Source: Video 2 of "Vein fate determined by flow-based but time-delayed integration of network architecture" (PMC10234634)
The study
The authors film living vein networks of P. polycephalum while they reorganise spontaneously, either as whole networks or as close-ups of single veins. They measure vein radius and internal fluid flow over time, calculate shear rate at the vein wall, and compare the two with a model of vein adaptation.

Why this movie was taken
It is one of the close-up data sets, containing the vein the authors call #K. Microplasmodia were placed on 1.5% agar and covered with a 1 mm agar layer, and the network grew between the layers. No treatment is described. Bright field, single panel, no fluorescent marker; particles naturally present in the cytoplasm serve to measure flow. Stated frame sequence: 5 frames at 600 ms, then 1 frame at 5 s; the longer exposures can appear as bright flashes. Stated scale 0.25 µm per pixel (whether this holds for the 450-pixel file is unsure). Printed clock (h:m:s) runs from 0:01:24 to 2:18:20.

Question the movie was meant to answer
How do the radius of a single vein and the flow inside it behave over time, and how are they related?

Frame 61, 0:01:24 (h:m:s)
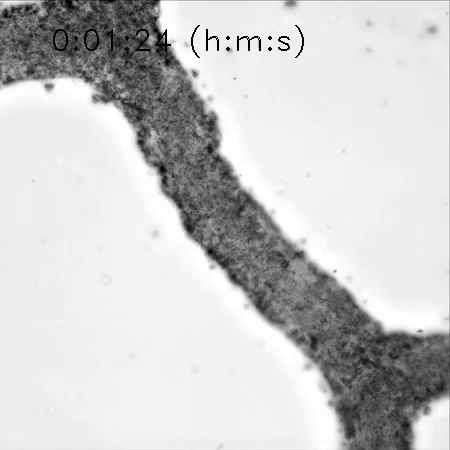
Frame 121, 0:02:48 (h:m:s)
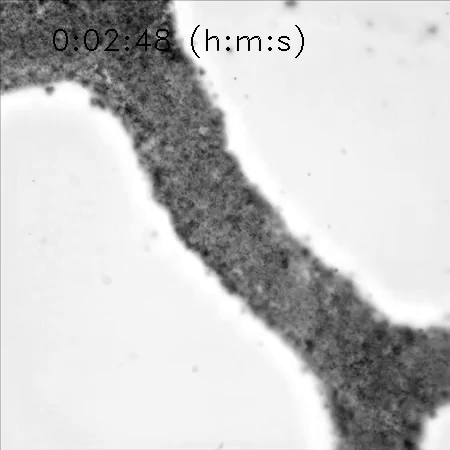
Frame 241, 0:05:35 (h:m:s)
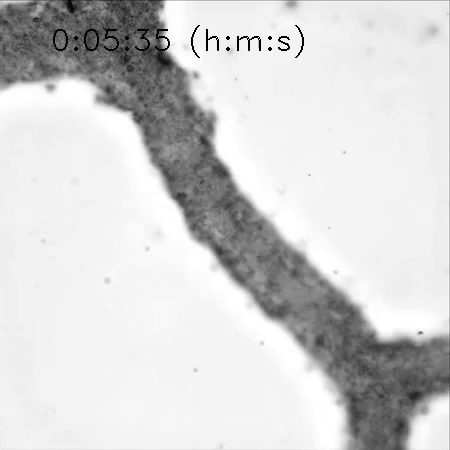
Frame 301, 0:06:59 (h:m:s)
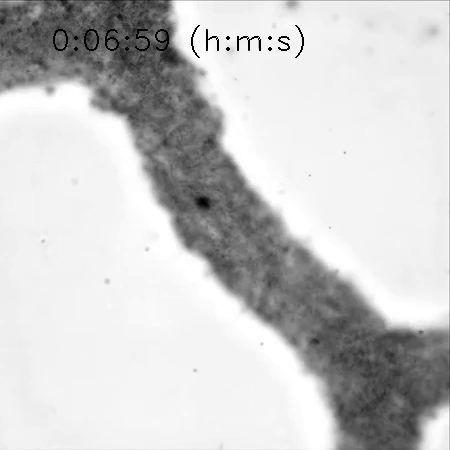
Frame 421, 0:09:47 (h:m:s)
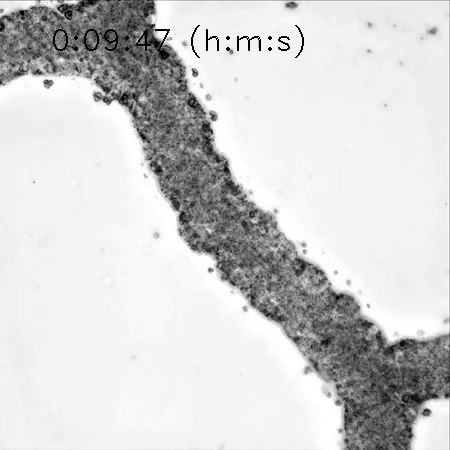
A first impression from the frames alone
Slow width swings may hide an irregular rhythm of about 20-25 min. Seen: the cycle-averaged width has lows near 0:11, 0:36, 1:37 and 1:59 and highs near 1:11, 1:48 and 2:10. The long gap between 0:36 and 1:37 contains a flat spell ending near 0:56 and a slim spell near 1:21-1:26, which could be weak lows. Several intervals are then 20-25 min, although the one before 1:37 is shorter. Established: the study's model includes a delayed wall response to shear, and delayed feedback can cycle. Inference: this could be a slow second oscillator or repeated exchange of endoplasm with the network. There are too few cycles to claim a rhythm.

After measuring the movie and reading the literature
Slow vein width swings show no detectable rhythm
Over more than two hours one slime mold vein slowly swells and thins together with its three neighbours, but the timing of the swings cannot be told apart from random drift, and the source paper already plots slow swings of this vein's radius.

What could not be tested comes first. Flow in this vein could not be measured, because only every 10th frame is available, so the cause of the swings is inferred. The rhythm test covers one vein in one movie.

A Physarum vein pumps about once every 72 s, and its average width also wanders over tens of minutes. The first reader asked whether a 20-25 min rhythm lies behind the wandering.

The swings are real. All 4 lows and 3 highs named by the reader are present, and the smoothed width ranges from 69 to 96 px. The suspected weak lows lie near 55 and 87 min, not 56 and 81, and both fade with more smoothing. All 3 of 3 adjoining veins in view swing with the vein (r = 0.88-0.93 after high-pass).

The rhythm is not supported. Most slow power lies at 28 min and longer. The 17-29 min band has no excess over coloured noise (p = 0.36), and the five intervals between lows are no more regular than chance (p = 0.26). Smoothed noise alone gives a typical spacing of 18.6 min. The test finds a planted 8% wave in 96% of trials but a 3% wave in only 33%, so a weak rhythm remains possible. Elsewhere, 1 of 6 regions in full network #1 stood out (p = 0.015, not significant after correcting for six tests) and #B did not; both records are short.

The best explanation is irregular redistribution of endoplasm. Since neighbouring veins swell together, volume probably comes from outside the field (inference). In network #1, total optical density varies by 2.2% while local blocks vary by a median 25%, and 8 of 15 pairs of regions are negatively correlated. Against it, optical density in #K stays high after 120 min while width falls.

Delayed shear feedback may shape individual swings. The paper shows clockwise loops for this vein and repeated slow swings in vein #1e. But its model spiral is damped. Linearised with the paper's own #K fits, ringing decays within minutes and its period ranges from 6 to 75 min at 1/radius shear, so something must keep driving it.

The paper already plots the slow radius and shear of #K and uses about 20 min only in synthetic test signals. I found no claim of a measured 20-25 min period, and this movie gives no grounds for one. What remains new is a negative test and a count of neighbours: an ordinary result.

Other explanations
1. Delayed shear feedback as the main cause (about 25%; it may shape each swing in any case). For: the paper shows clockwise shear-radius loops for #K, three successive slow radius peaks in vein #1e fitted by the delay model (Fig. 2D), and a model that spirals when t_adapt < 8 t_delay. Against: in the model that spiral is damped. With the paper's #K fits, my linearised calculation with shear falling as 1/radius gives periods of 6-75 min depending on window, decay in 2.5-4 min and at most 14% of amplitude kept per cycle; steeper shear dependence keeps up to 33%. A 350 s delay can give about 24 min, with 12% kept. Outside drive would be needed. A direct test (shear leading radius at each swing) could not be run here.
2. A separate 20-25 min oscillator (about 6%). For: the last 45 min (low 96, high 108, low 119, high 130) look regular, and 1 of 6 network #1 regions gave p = 0.015. Against: no excess in #K although 8% waves are found 96% of the time; 5 of 6 regions and #B show none. A 3-5% wave is not excluded.
3. Focus, drift or exposure artefact (under 3%). Early focus changes are visible, but swings of about a third of mean width occur in clear outlines and several veins.
4. Pumping strength driving mean width (about 1%). Amplitude is higher when the vein is narrow (r = -0.49, p = 0.010), but amplitude times width is unrelated to width (r = 0.02): the pattern expected from geometry.

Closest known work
PMC10234634 (source, opened): nearest. Same vein, slow radius plotted against shear; loops explained by delayed shear feedback and network flow; a second vein (#1e) shown with repeated slow swings. Left as new: only a negative periodicity test on #K and the count that 3 of 3 neighbouring veins swing with it.
PMC8782570 (eLife 2022, opened, passages only): Physarum network growth in one region at the expense of another. Differs: slow trends are removed with a filter of about 200 s, so slow swings are not analysed.
PMC6478327 (endoplasm flow in mesoplasmodia, seen in search, not opened).
Marbach et al. 2023 model paper, cited by the source, not found in my search and not read.

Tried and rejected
Counting dips at several settings: the mean interval is 21.7, 27.1 or 36.2 min as the prominence limit rises, so '20-25 min' depends partly on which dips count. Resonant AR2 fit: best resonance at 20.9 min, heavily damped, not preferred by AIC. Amplitude leading width change: best correlation 0.25. Pumping period against slow width: r = 0.09. Rhythm in other veins: 1 of 6 regions of network #1 at p = 0.015, others p = 0.20-0.95; #B p = 0.93 on an assumed 72 s per pump. Network #1 time uses its printed clock (2 s per frame), which gives pumping of about 100 s but differs from the stated 6 s acquisition interval. Particle velocimetry: impossible with every 10th frame. Clocks of the #B, #C and #E/F/G movies are not believable.

